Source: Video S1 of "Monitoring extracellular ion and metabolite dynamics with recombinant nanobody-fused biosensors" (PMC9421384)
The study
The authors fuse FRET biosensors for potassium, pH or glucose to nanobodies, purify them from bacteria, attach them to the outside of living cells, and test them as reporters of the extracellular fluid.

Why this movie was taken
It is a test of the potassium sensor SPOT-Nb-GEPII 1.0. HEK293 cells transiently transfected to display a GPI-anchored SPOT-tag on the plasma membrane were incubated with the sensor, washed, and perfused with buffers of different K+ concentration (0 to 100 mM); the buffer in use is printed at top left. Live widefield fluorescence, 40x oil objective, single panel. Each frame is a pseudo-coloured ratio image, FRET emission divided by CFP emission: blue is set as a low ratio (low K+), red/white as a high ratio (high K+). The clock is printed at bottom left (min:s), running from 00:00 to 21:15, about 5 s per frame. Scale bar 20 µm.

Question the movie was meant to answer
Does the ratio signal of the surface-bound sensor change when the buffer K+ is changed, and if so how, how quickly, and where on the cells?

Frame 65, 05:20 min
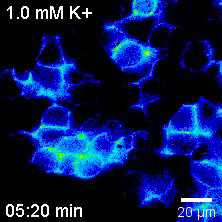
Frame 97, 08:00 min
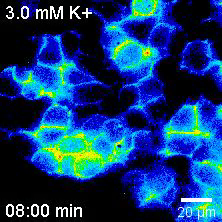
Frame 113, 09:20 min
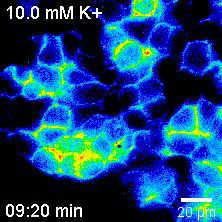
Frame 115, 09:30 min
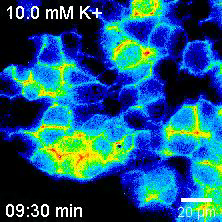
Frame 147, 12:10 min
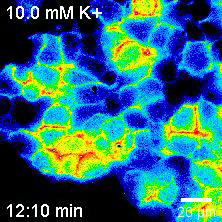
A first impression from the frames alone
Tethered sensor gives a visible step at 0.3 mM yet still responds strongly from 10 to 30 and 30 to 100 mM. Seen: every dose gives a step, and unclipped membranes still rise clearly at 30 and 100 mM. Established: a single-site binder goes from 10 to 90% occupancy over about 81-fold in ligand, and the cited half-saturation values (about 0.4 mM in solution, 3.5 mM on cells) predict little room left above 30 mM. Inference: the surface pool may contain sensors of mixed affinity, for example crowded or sterically strained copies beside freer ones, or the large high-dose steps may come from ionic strength, a nonlinear display, or background. A two-component surface pool would be a useful property of nanobody tethering.

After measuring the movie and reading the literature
Broad potassium response mostly fits one weaker site
The cell-tethered potassium sensor does respond all the way from 0.3 to 100 mM, but the paper's own figure already shows this, and one binding site with a half-point near 9 mM explains most of it; a slightly too-shallow curve remains unexplained.

The first reader was struck that a potassium sensor held on cells by a nanobody shows a step at 0.3 mM and still climbs to 100 mM, and suggested that the surface carries copies with different affinities.

The deciding tests of that idea (raw two-channel data, doses above 100 mM, soluble fusion, varied tag density) cannot be run here, so what follows about cause is inference from one movie and the printed curves.

The observation holds. I decoded the colours and kept membrane that stayed inside the colour scale. In 36 of 36 patches both top doses give clear steps; the 0.3 mM step is clear in 30 of 36. After drift removal the plateaus sit near 5, 13, 29, 55, 79 and 100%. The glucose sensor, decoded alike, flattens after about 3 mM, so saturation is detectable. One caution: before any potassium the signal creeps up by as much as the 0.3 mM step.

The argument for two affinities loses its main support. It used a half-saturation of 3.5 mM, which belongs to traptavidin-coupled sensor on HeLa cells. For this construct the paper gives 8.6 mM, and a one-site fit gives more than 3.5 mM in 36 of 36 patches, median 9.3. At 8.6 mM the last two steps should be 26 and 16%, against 16 and 7% at 3.5 mM. Salt is an unlikely cause because sodium chloride was lowered as potassium chloride rose, and constant background or sodium competition would leave a one-site curve hyperbolic.

Some measurements go against a pure single site. The slope is below 1 in 32 of 36 patches and the last step exceeds the one-site prediction in 34 of 36. My readings of Fig 2C and of the HER2 curve give 0.86 and 0.71, while purified protein is near 1. In simulation neither drift nor reading error alone produces this. The mild shallowness is thus probably real; its cause is not shown. Two-site fits are unstable and brighter pixels are not shallower, and measured regions include out-of-focus light. I give mixed affinity about 20%.

The paper already plots the staircase and curve in Fig 2A-C and repeats them with HER2 in Fig 4D. That tethering to cells weakens apparent affinity was published in 2021. What is left as new is only the slope.

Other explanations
1. Two-affinity surface pool (about 20%). For: the shallow slopes above, against close to 1 for purified GEPIIs; lower two-site residuals. Against: four parameters on six doses; constants unstable (1.1 and 19 mM in one pixel set, 6 and 500 mM, a bound, in another). AICc preferred Hill to one-site in 0 of 36 patches, but with six doses that test is weak and cannot exclude it. Pixels starting brighter are less shallow (0.72 to 0.84), opposite to a crowding prediction, though starting level is a poor proxy for tag density.
2. Ionic strength or Na+ competition (under 5%). NaCl was lowered as KCl rose. Competition at constant Na+ + K+ leaves an exact hyperbola; same rms as one-site. A direct salt effect on the fluorophores was not tested.
3. Nonlinear or clipped display (under 5% as the main cause). Clipped pixels excluded; Fig 2A, plotted from ratios, also shows about 20% for each of the last two steps.
4. Background and drift (contribute to slope, not to the steps). A constant offset per channel keeps a one-site ratio hyperbolic (algebra). Removing drift moved n from 0.78 to 0.83; simulation says drift alone is not enough. Cell regions include out-of-focus light (Fig S4A region covers the whole cell), so mixed signals within a region are untested.

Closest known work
Nearest: PMC9421384 (source, opened): same data plotted with EC50 8.6 mM. Left as new: only that the slope is below 1, which it does not discuss in the passages read.
PMC8630794 (opened): same GEPII 1.0 tethered by traptavidin on HeLa; EC50 3.46 mM, sensitivity and range reduced on immobilisation, higher basal ratio attributed tentatively to close sensor packing. Differs in anchor, cell and EC50.
PMC5681659 (opened): purified GEPII 1.0, EC50 0.42 mM, Hill slopes close to 1; differs as soluble protein.
PMC6331434 (opened): related KIRIN1, one-site, Kd 1.66 mM, Hill 1.05, no Na+ response to 150 mM.
PMC6927797 (opened): protocol only.
PMC12473246 (listing only): tether length matters for a surface ATP sensor.

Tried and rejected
Two-site fits (unstable constants). Na+ competition (identical to one-site). Pixels split by starting level for crowding: slope 0.72 to 0.84, wrong direction. Whole-cell mask including black pixels: EC50 pushed to 14 mM, probably by the display floor, discarded. My own earlier view that drift and reading error explain the shallow slope: simulation does not support it fully. AICc per patch: too few doses to be decisive. Kbp two-site literature search: nothing relevant.

